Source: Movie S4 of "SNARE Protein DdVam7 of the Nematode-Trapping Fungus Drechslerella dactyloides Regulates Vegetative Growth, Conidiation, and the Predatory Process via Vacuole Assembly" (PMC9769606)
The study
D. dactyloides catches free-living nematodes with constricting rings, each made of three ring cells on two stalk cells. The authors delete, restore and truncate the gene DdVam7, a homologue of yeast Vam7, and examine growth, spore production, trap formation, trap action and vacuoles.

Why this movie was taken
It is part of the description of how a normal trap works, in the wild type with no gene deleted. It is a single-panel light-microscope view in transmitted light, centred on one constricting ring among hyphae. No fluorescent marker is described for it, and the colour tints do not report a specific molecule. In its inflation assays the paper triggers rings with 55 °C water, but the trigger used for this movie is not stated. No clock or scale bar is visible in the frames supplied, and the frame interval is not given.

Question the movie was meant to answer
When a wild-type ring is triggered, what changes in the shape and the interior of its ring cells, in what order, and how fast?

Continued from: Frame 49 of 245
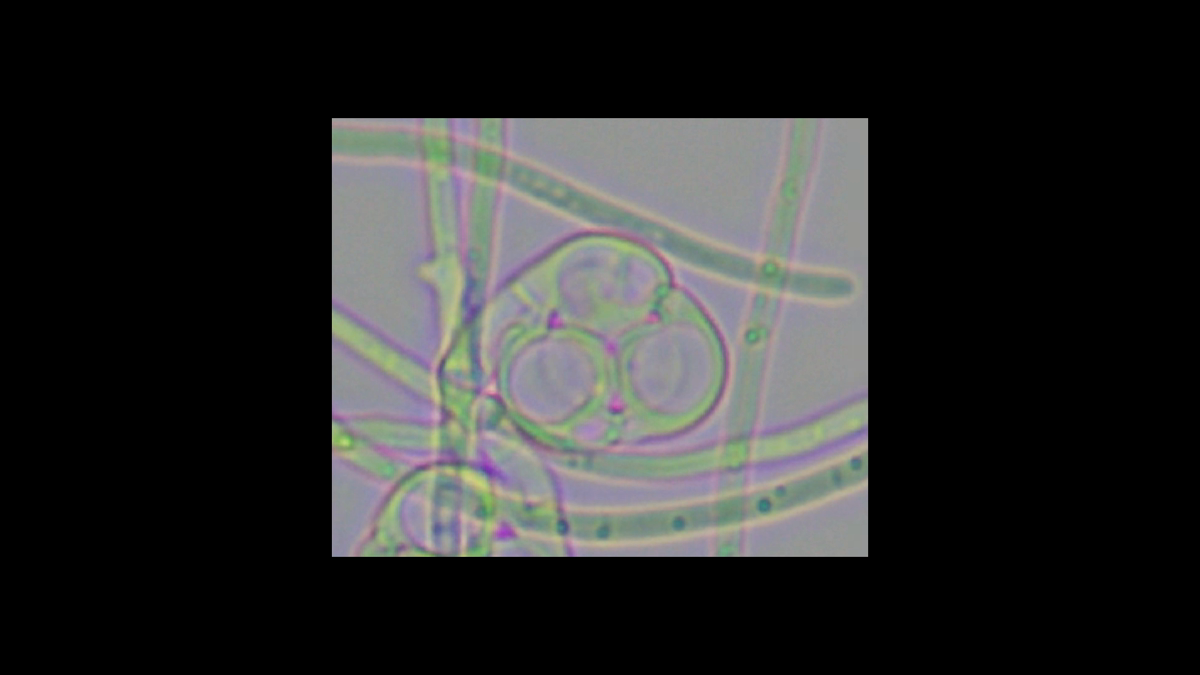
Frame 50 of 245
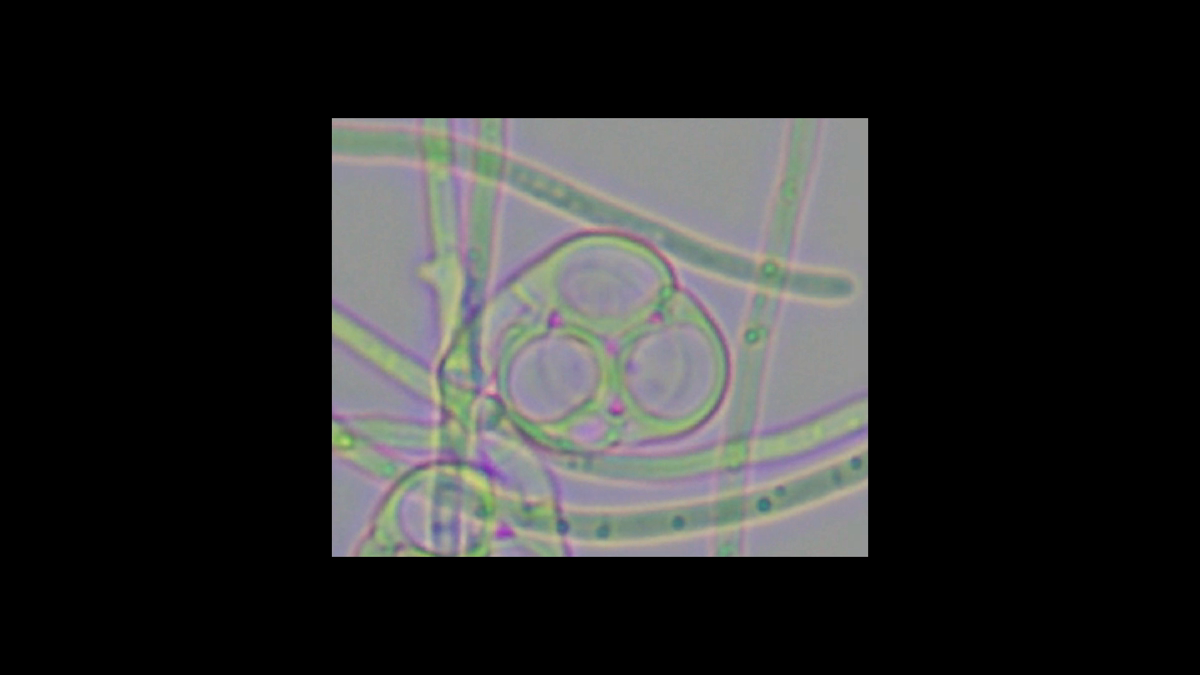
The third ring cell nearly completes its vacuole consolidation, so all three ring cells now hold one dominant vacuole. Its lobed compartment has become a single smooth oval: the cytoplasm that indented it from the lumen side has withdrawn into the rim, and only faint arcs still cross it. The oval fills much the same space as the lobes did, and the cell has not visibly grown, so fusion of the lobes and rounding under membrane tension explain this better than swelling alone. A Vam7 homologue could serve that step, but this movie does not test it.

In the second cell, the vacuole enlarges by roughly a seventh in outline, thinning the rim toward the lumen, and the small dark body already faint at its edge becomes distinct, perhaps trapped cytoplasm. The small vacuole near the lower septum stays separate, so fusion is not total.

The jump comes as one held picture replaces another, leaving the true speed unknown.

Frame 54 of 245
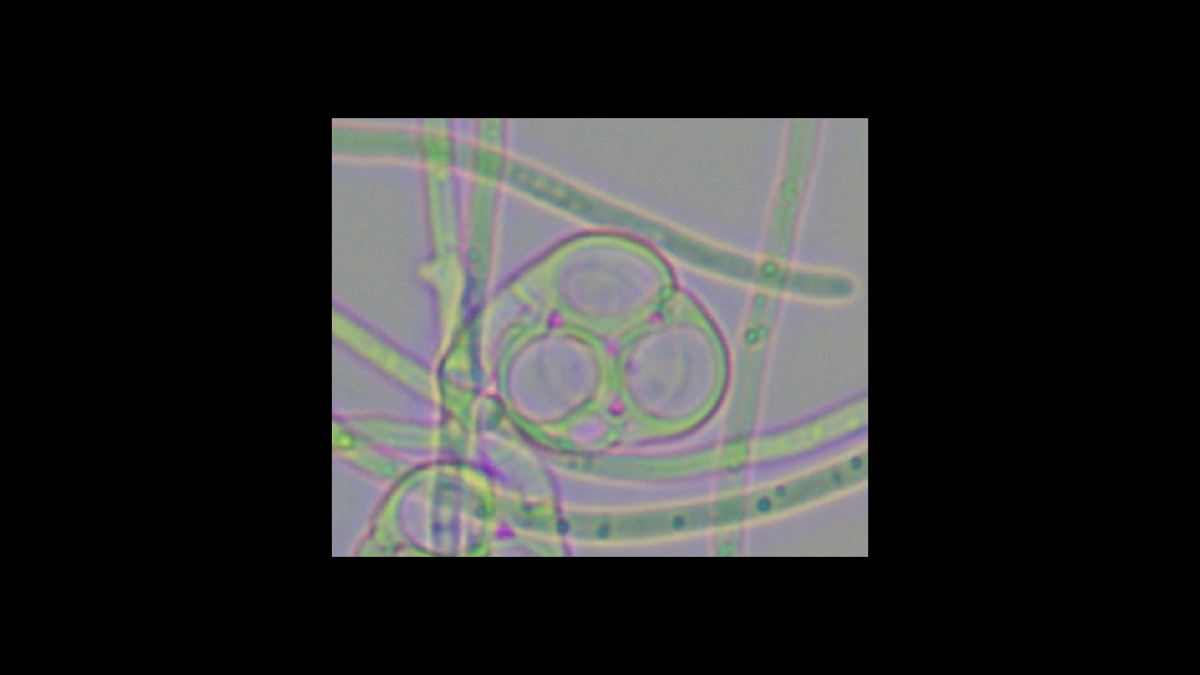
The ring cells are shown exactly as at frame 50, because frames 50 to 54 repeat one picture. Each cell holds one dominant vacuole inside a thin cytoplasmic rim, and the small vacuole near the lower septum is separate. The repeat cannot show that the swollen shape is stable or that fusion or water uptake has ended.

Faint arcs cross all three vacuoles, roughly parallel to the outer wall. They run somewhat inside the line of the resting lumen edge in the second and third cells, and at a different slope in the cell beside the stalk. A rim of the ruptured outer wall, carried inward with the ring and lying above or below the focal plane, could give such arcs, since the outer wall is known to break on inflation in this species (PMC10651832). Residual membranes or optical fringes parallel to the vacuole's edge remain possible, and nothing here decides between them.

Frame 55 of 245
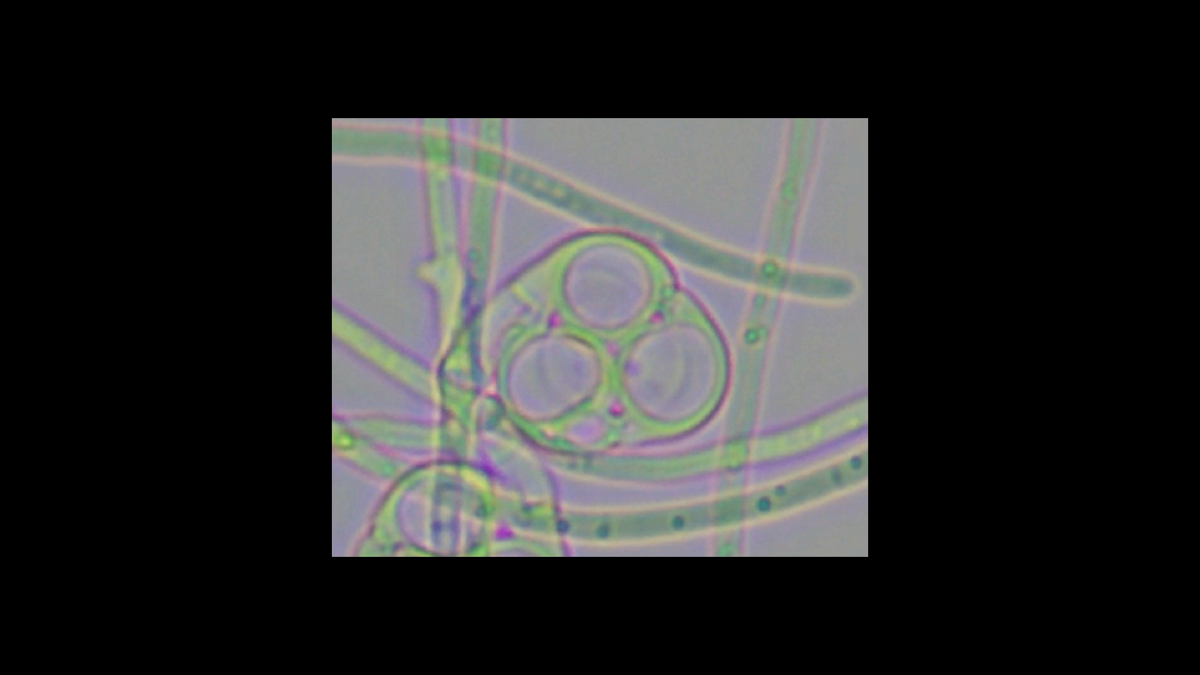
The third ring cell's large vacuole becomes a sharply bounded sphere-like compartment, so all three cells now hold a rounded one. Between one picture and the next, its broad, blurred oval narrows along the cell and deepens toward the lumen, ending nearly circular, while cytoplasm fills the space it leaves beside both septa.

The cell outline, septa and the other two vacuoles nearly hold still, so this is internal reshaping, not a general focus shift or much further inflation. The vacuole's visible area rises by about five percent, and a sphere would also gain depth out of the plane. Rounding under membrane tension after a last fusion is the likeliest reading, with some water uptake into the vacuole possible as well; no merger is seen.

A faint arc still crosses the rounded vacuole, which modestly favours something outside it, such as a wall rim, over an internal membrane. The true speed is unknown.

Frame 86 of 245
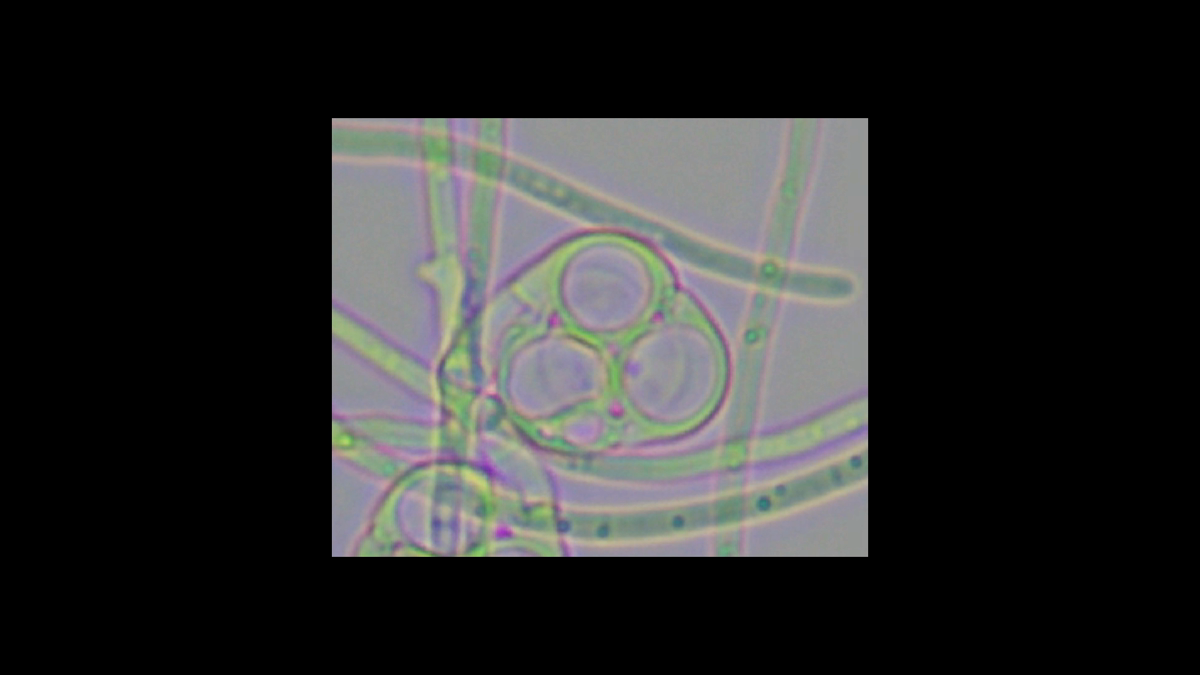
The ring cells are still remodelling their vacuoles long after closure, and in two ways. The third cell's round vacuole enlarges steadily, by about seven percent in outline between frames 55 and 85, most of it by frame 69. The second cell's vacuole gains only about two percent, and the ring outline, septa and remaining gaps hold. Vacuolar space in the third cell therefore probably grows at the cytoplasm's expense, by water uptake or by fusion of vacuoles too small to see.

The cell beside the stalk instead changes shape. Its large vacuole pushes a blunt lobe toward the lower septum on the lumen side, thinning the cytoplasm there, while its lower edge turns from nearly straight to indented above the small vacuole. The outline does not gain area overall. It may have just fused with a compartment too faint to resolve; pressure against uneven cytoplasm is the alternative, since no merger is seen and the small vacuole remains separate.

This lobe appears between frames 84 and 85, whereas the third cell's growth spreads over several new pictures, so it is gradual.

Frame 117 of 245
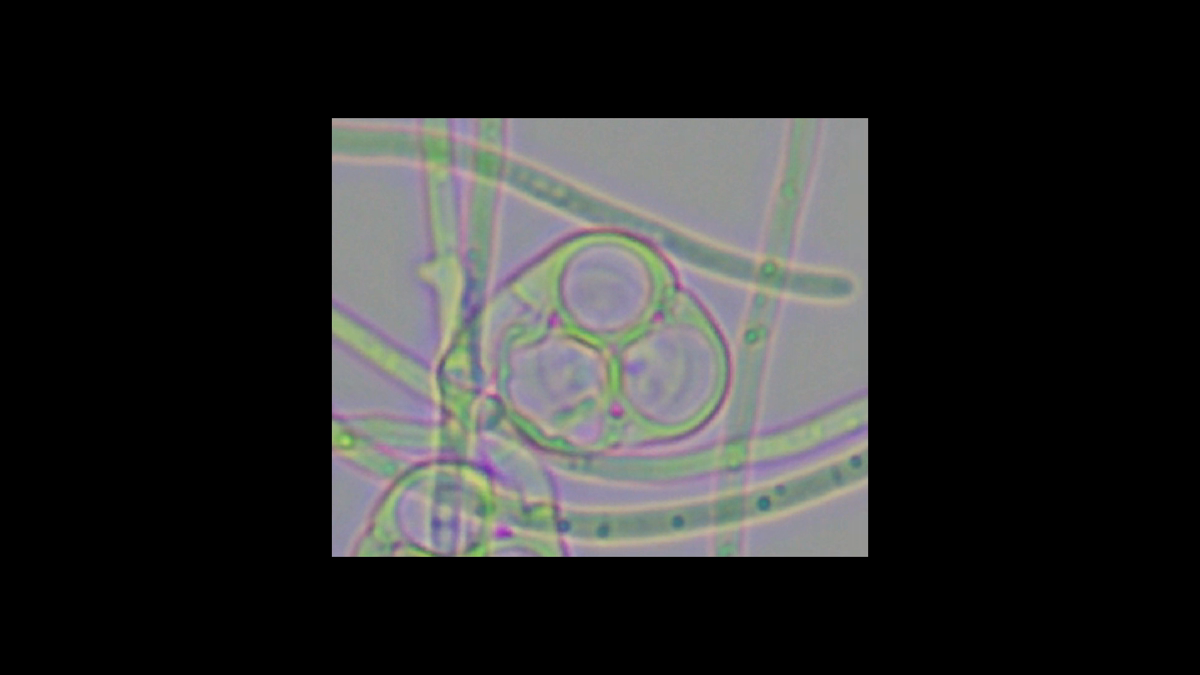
The cell beside the stalk now appears to join its small vacuole near the lower septum to its large one, making one compartment that fills most of the cell. The continuous band of cytoplasm between them opens at its end next to the outer wall, leaving a short, dense bar within a broad pale space. The ring outline does not grow, so this is vacuolar rearrangement, not renewed inflation. Fusion is the likeliest reading, with the bar as a strand of cytoplasm not yet withdrawn, although two vacuoles overlapping in depth could look similar.

The merged vacuole has a scalloped edge on the stalk side, probably slack membrane that has not yet rounded up; loss of membrane tension is another possibility. In the second cell, the dark body at the vacuole's edge enlarges slightly and the interior becomes patchier, while the third cell's vacuole grows only about two percent.

The opening is gradual. The edge scallops and the band thins from frame 93, the band weakens further at 101 and 106, and by 117 the passage is clear. Over these successive pictures the small vacuole passes from separate to joined.

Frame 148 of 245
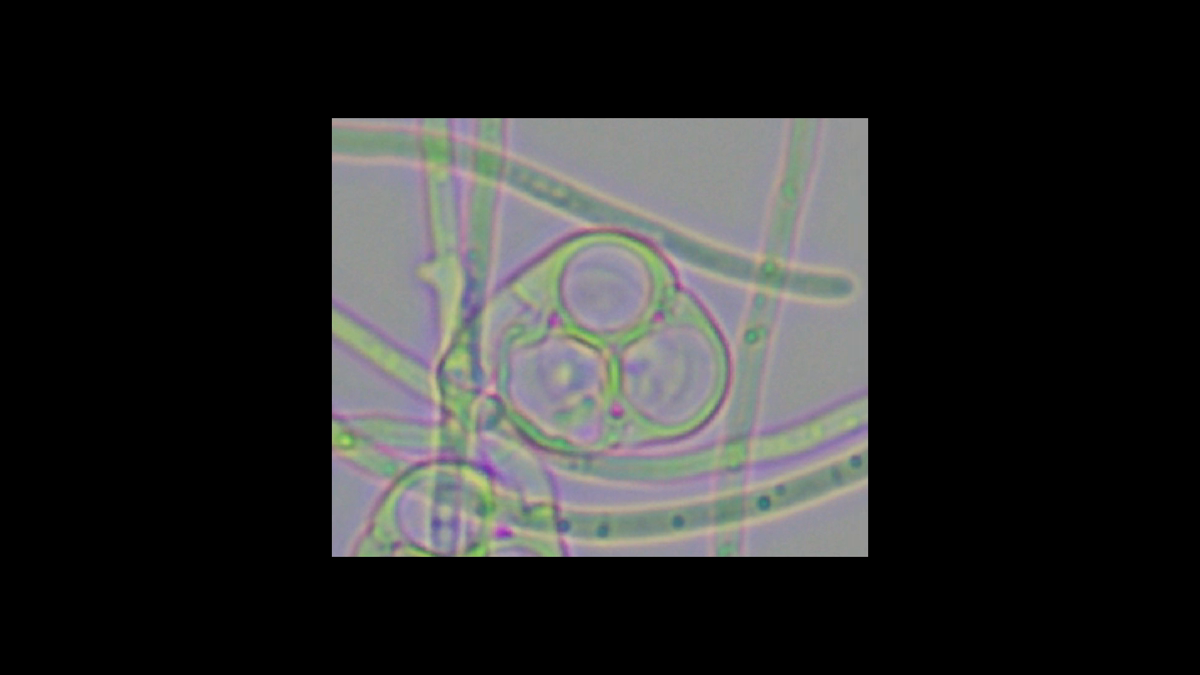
The three ring cells hold their inflated shape and their large vacuoles, with only minor rearrangement inside the cell beside the stalk. A small refractile spot circled by faint rings strengthens near the middle of its vacuole, faint at first and clear by about frame 138. It is probably a granule or vesicle inside or just above the vacuole, drifting in depth; a leftover of the earlier fusion is possible. Without a marker, its identity stays open.

The dense bar toward the lower septum turns from a fairly continuous strand into rounder clumps, as a cytoplasmic strand might when breaking up, but it has not withdrawn. The scalloped edge on the stalk side has not rounded up either, in contrast to the third cell's smooth vacuole. This weakens my suggestion that the slack was only brief; low membrane tension or attachment to surrounding cytoplasm could maintain it. The steady ring outline and gaps argue against any visible collapse of the cell.

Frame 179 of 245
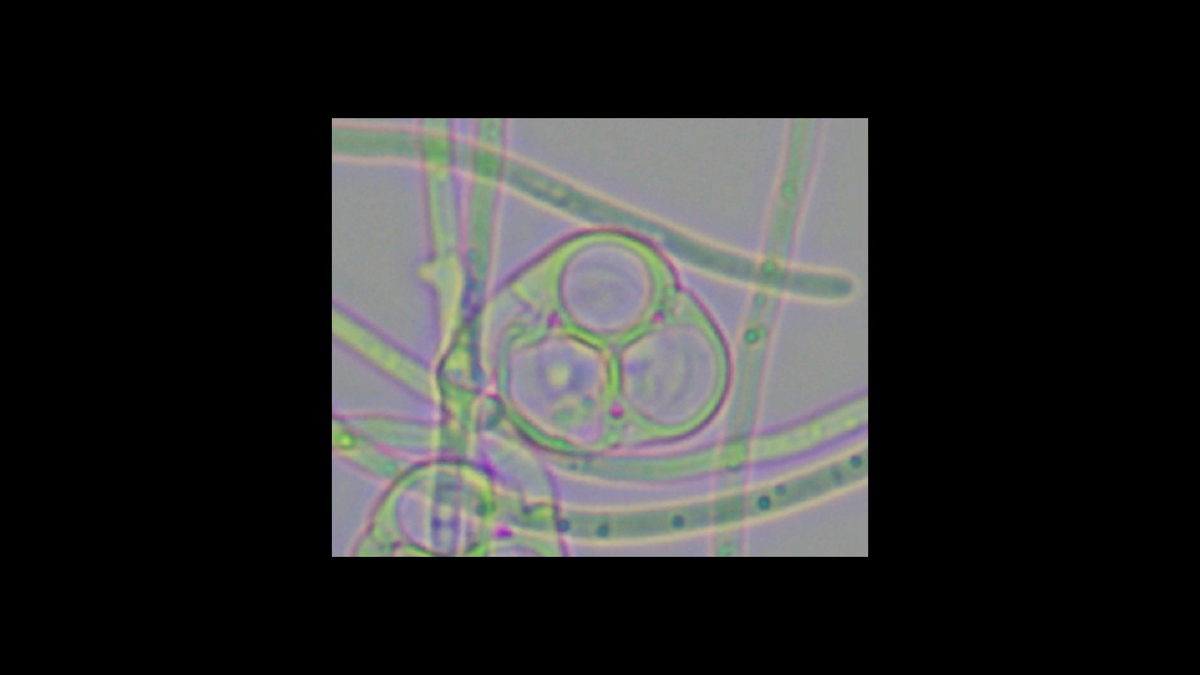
The ring cells stay inflated and keep one dominant vacuole each. What activity is plain to see is inside the cell beside the stalk. The refractile spot in its vacuole becomes broader by about half in area, with a wider dark surround, and shifts slightly toward the stalk; most of this appears at frame 159. The septa and the other two vacuoles keep their focus. The spot broadens without losing contrast, which fits real growth, such as material gathering, at least as well as a granule or vesicle drifting in depth.

The clumped remains of the cytoplasmic strand toward the lower septum look slightly smaller and more separate, which fits slow breakup or retraction, but they persist. The vacuole's edge along the outer wall looks at most a little less scalloped. The third cell's vacuole still widens very slightly.

Ring outline and closed seams hold over several new pictures, so closure outlasts this rearrangement and needs no further visible swelling. Vacuole remodelling has slowed to minor adjustments from picture to picture, though the time between pictures is unknown.

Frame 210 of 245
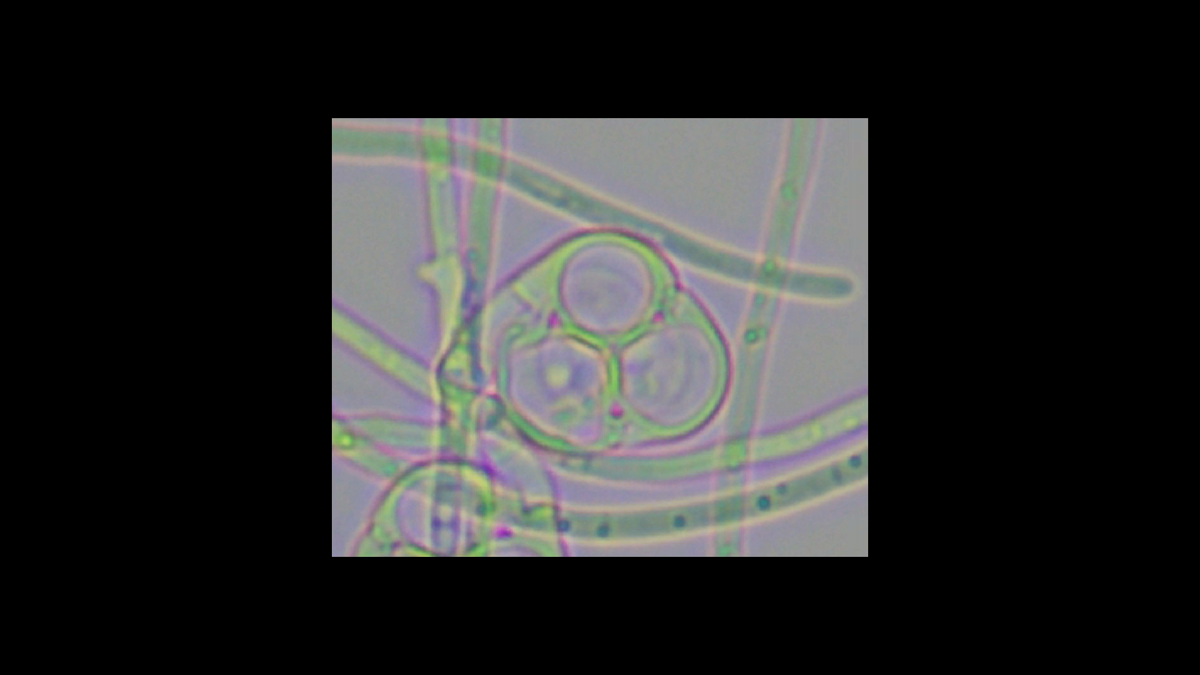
The ring cells have settled into a nearly steady inflated state: each keeps one dominant vacuole within a rim of cytoplasm, and the closed seams, septa and outer contour do not move. Closure therefore holds without further visible swelling, probably because turgor still presses the stretched walls together.

Only small contents shift. In the cell beside the stalk, the refractile spot keeps nearly the same size and contrast, so whatever broadened it earlier has almost stopped, while the clumps toward the lower septum loosen a little but persist. The dark body at the edge of the second cell's vacuole fades, so it is more likely a mobile inclusion moving out of focus than a growing structure, as I implied at frame 117. The third cell's vacuole gains about another one percent in outline.

The cell beside the stalk still has an angular vacuole unlike the third cell's smooth sphere, so its shape now looks long-lasting. Attachment to, or confinement by, surrounding cytoplasm probably explains this better than a brief pause after fusion.

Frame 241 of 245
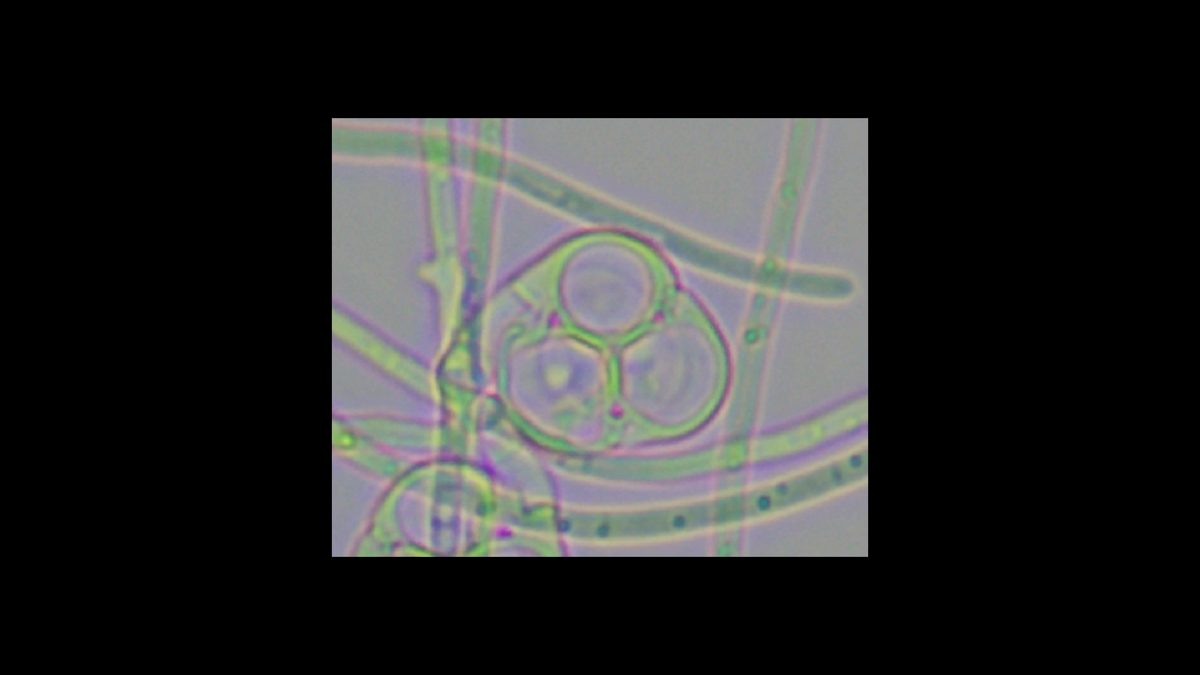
The ring cells show almost no further change: each stays inflated around one dominant vacuole, and the pressed seams, septa and outer contour hold. In the cell beside the stalk, the clumped cytoplasm toward the lower septum softens slightly by about frame 225, then stays put. The refractile spot remains within or over the vacuole, whose outline is still angular. Such small differences could come from granules drifting in depth, and they give no sign of another fusion. The third cell's vacuole has all but stopped growing, after gaining about fifteen percent in outline since frame 55.

By this late stage the movie supports an order: rapid inward swelling, slight tightening of the closure, then vacuole consolidation at a different pace in each cell and slow enlargement of one vacuole. Large vacuoles are therefore not needed to start closure; they may instead help hold the enlarged cell volume, but this movie does not test that.

Several new pictures fall in this stretch, so the stability is real. Granules in nearby hyphae have also kept their places since the trap closed, so either the recording is short or cytoplasmic streaming there has stopped, perhaps through heat.

